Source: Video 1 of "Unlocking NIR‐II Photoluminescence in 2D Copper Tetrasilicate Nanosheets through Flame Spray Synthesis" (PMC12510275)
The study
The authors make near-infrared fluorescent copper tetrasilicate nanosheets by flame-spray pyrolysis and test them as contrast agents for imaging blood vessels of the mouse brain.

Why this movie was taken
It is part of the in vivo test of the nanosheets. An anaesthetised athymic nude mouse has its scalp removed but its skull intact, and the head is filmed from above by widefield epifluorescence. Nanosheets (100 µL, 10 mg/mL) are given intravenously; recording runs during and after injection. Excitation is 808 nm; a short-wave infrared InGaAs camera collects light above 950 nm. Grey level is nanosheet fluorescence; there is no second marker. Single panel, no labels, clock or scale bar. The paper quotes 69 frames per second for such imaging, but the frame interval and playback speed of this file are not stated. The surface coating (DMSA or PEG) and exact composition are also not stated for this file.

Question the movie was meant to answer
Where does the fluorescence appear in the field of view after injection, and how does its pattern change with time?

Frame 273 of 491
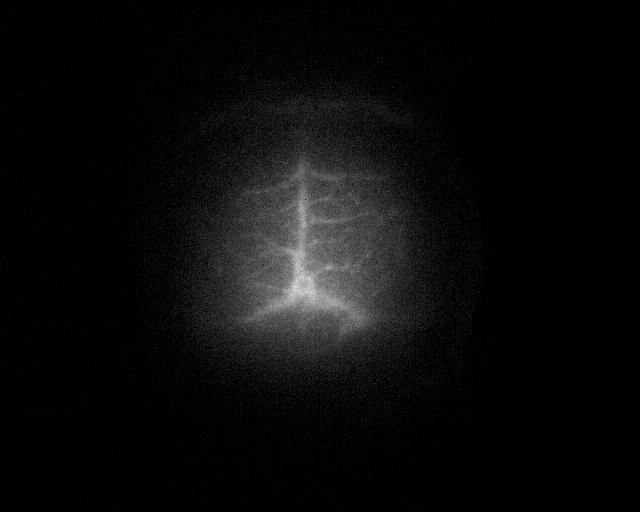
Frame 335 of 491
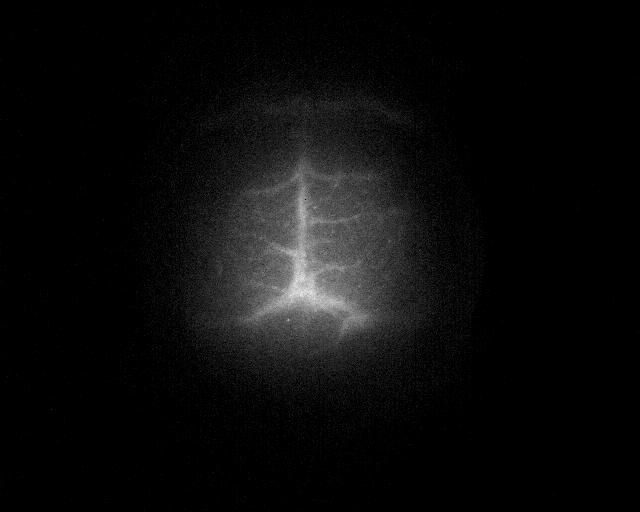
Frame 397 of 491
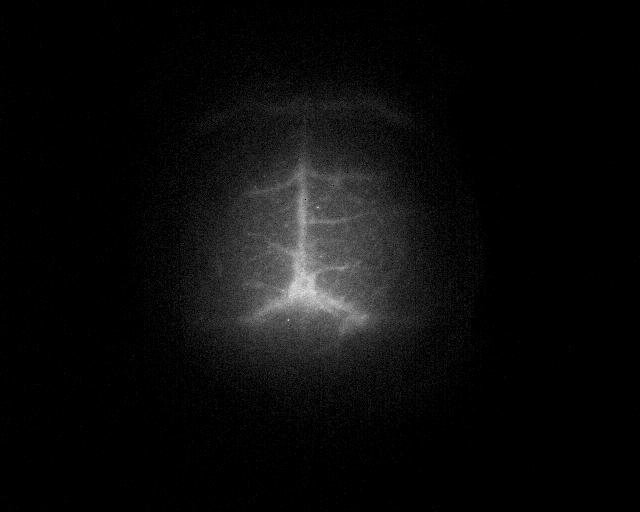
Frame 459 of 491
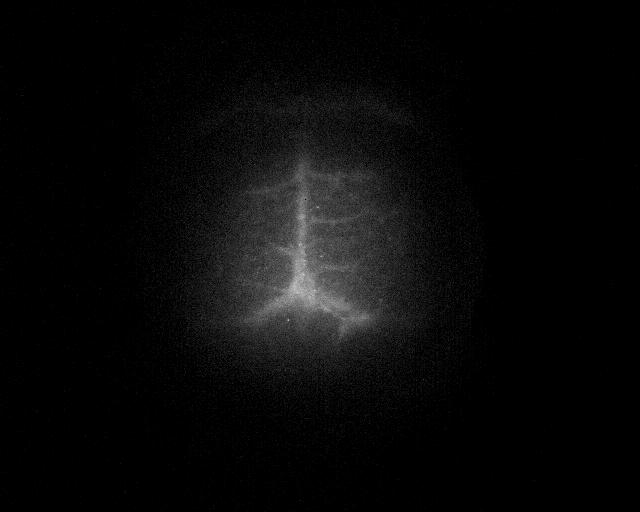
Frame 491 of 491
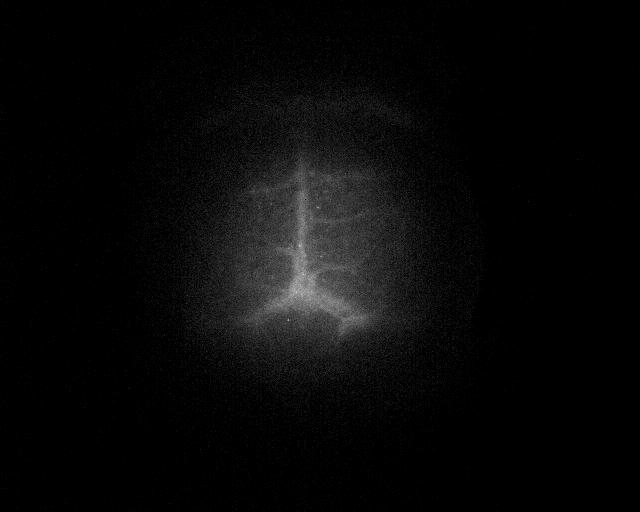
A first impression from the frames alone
An arrested cluster appears to double, then a dimmer point is held slightly further forward. A bright point is fixed at frames 351 and 365, looks double or elongated at 379, and is replaced at 393 by a dimmer point slightly forward that persists to 491. Inference: a lodged cluster may have broken, with part washed on and part caught again. It could also have been hit or replaced by a second cluster, since another was travelling in this area at that time. Break-up and re-lodging would bear on whether such aggregates block flow only temporarily.

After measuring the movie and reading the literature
Stuck bright particle vanishes as another passes
In one event in one mouse, a bright nanosheet particle or cluster that had stopped over the brain vanished as a second particle passed beside it, and a dimmer fixed spot built up nearby; the apparent doubling was the passing particle, and whether the passage caused the loss is untested.

This is one event at one of four fixed points, in one animal. Whether one particle knocked another loose cannot be tested here, and the one control count is not encouraging: of two clear close passages, one was followed by loss (A); a frontal point (F) was passed just as closely at 424-429 and stayed.

What is seen is firm. A bright point (A) appears at frame 341, stays at (318.4, 259.1) through 379 and is gone by 381. I first suspected a flickering camera pixel because the spot is two pixels wide. That fails: F drifts in over frames 333-342 before stopping, and such steps occur in the head after dye arrival, not in the borders checked. F and the cerebellar point stay put, so the head did not move.

The 'doubling' is a second spot. It enters at frame 365, comes within 2.4 px of A at 379 and continues to 391. It carries equal light before (405 +/- 49) and after (354 +/- 37), so it did not pick up A (475 +/- 11). Another spot that might have passed for a fragment is already present at 379 while A is intact. By the first reader's own criterion, an independent particle entering as A disappears, break-up is not supported.

The dimmer point (N) is also real. It lies 3.8 px away, begins at 381 and carries 0.73 of A's flux. Chance alone seldom places a new fixed point so near in space and time (about 6e-4, post hoc; eight sites in the head), but this does not separate a re-caught A from a new particle caught in the same vessel. For re-catching: N lies on the line of a weak approach to A at 338-340. Against: light along that path falls to less than half at 381-384 and then recovers, neighbours are as bright in the directional control at 380-381, and N brightens later by one aperture though not by the other.

I infer that an arrested particle left its site about when another passed. Cause, and the identity of N, are untested. Flux may change with depth or sheet orientation, and a two-pixel gap may span different vessels.

The source paper describes small circulating clusters and aggregation of bare sheets; its in vivo figures do not show lodging or release. Obstruction and clearance of injected microspheres in mouse cortex is known, and a related droplet study reports no significant arrest. What remains new is a single frame-by-frame record. Two-photon imaging with a vessel marker would decide it.

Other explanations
1. Break-up with a remnant re-caught at N (first reader): about 12%. For: N/A = 0.73, nearness, shared bearing. Against: the 'double' is P, tracked since 365; P (405 +/- 49) and Q (354 +/- 37) are equal within error; R is already detected at (312,258) at 379 while A is intact (z 4.6), so it is not a fragment; no second fragment found; budget does not close.
2. N is an independent new catch, A washed out of view: about 40%. For: N builds gradually, tail on its far side at 383-388. Against: close in time and place.
3. A moved whole to N, dimmer through depth or sheet orientation: about 35%. For: bearing, timing. Against: missing light at 381-384.
4. P and A left as one unresolved spot: about 3%; expected about 880, measured 354 +/- 37.
5. Camera or compression artefact: <3%; head motion excluded.
The remainder is undecided. These rivals concern N; the separate question of whether P dislodged A stands at about 35%.

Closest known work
Nearest: PMC5919759 (passages opened): injected microspheres obstruct mouse cortical capillaries and 75-80% of obstructed capillaries regain flow in 24 h; it says dislodging mechanisms are unresolved. Same: arrest and clearance of injected particles. Differs: hours to days, two-photon.
PMC9204343 (passages opened): microsphere plugs; it states recanalisation was not shown in real time.
PMC9811471 (passages opened): transcranial NIR-II droplet localisation with no significant capillary arrest reported.
PMC12799139 (passages opened): stall times of single microbubbles by ultrasound.
PMC7990195: abstract opening only, clot-fragment model. PMC11045747: searched inside, no match.
Left as new: only one frame-by-frame record of an arrested particle's loss coinciding with a passer.

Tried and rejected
Hot pixel: rejected by approach tracks and restriction to the head after dye arrival. Head motion: rejected. Splitting: flux does not close and R predates A's loss. Merging of A into P: rejected by flux. Directional control: N's direction stands out from 382-385 but not at 380-381. Passage control over all four fixed points: 2 multi-frame passages, 1 followed by loss; four further single-frame detections near A, N or F were not followed by loss; none near C. This lowered the probability of dislodging by passage from my first draft's 55%. Passages dimmer than 4.5 sd would be missed.

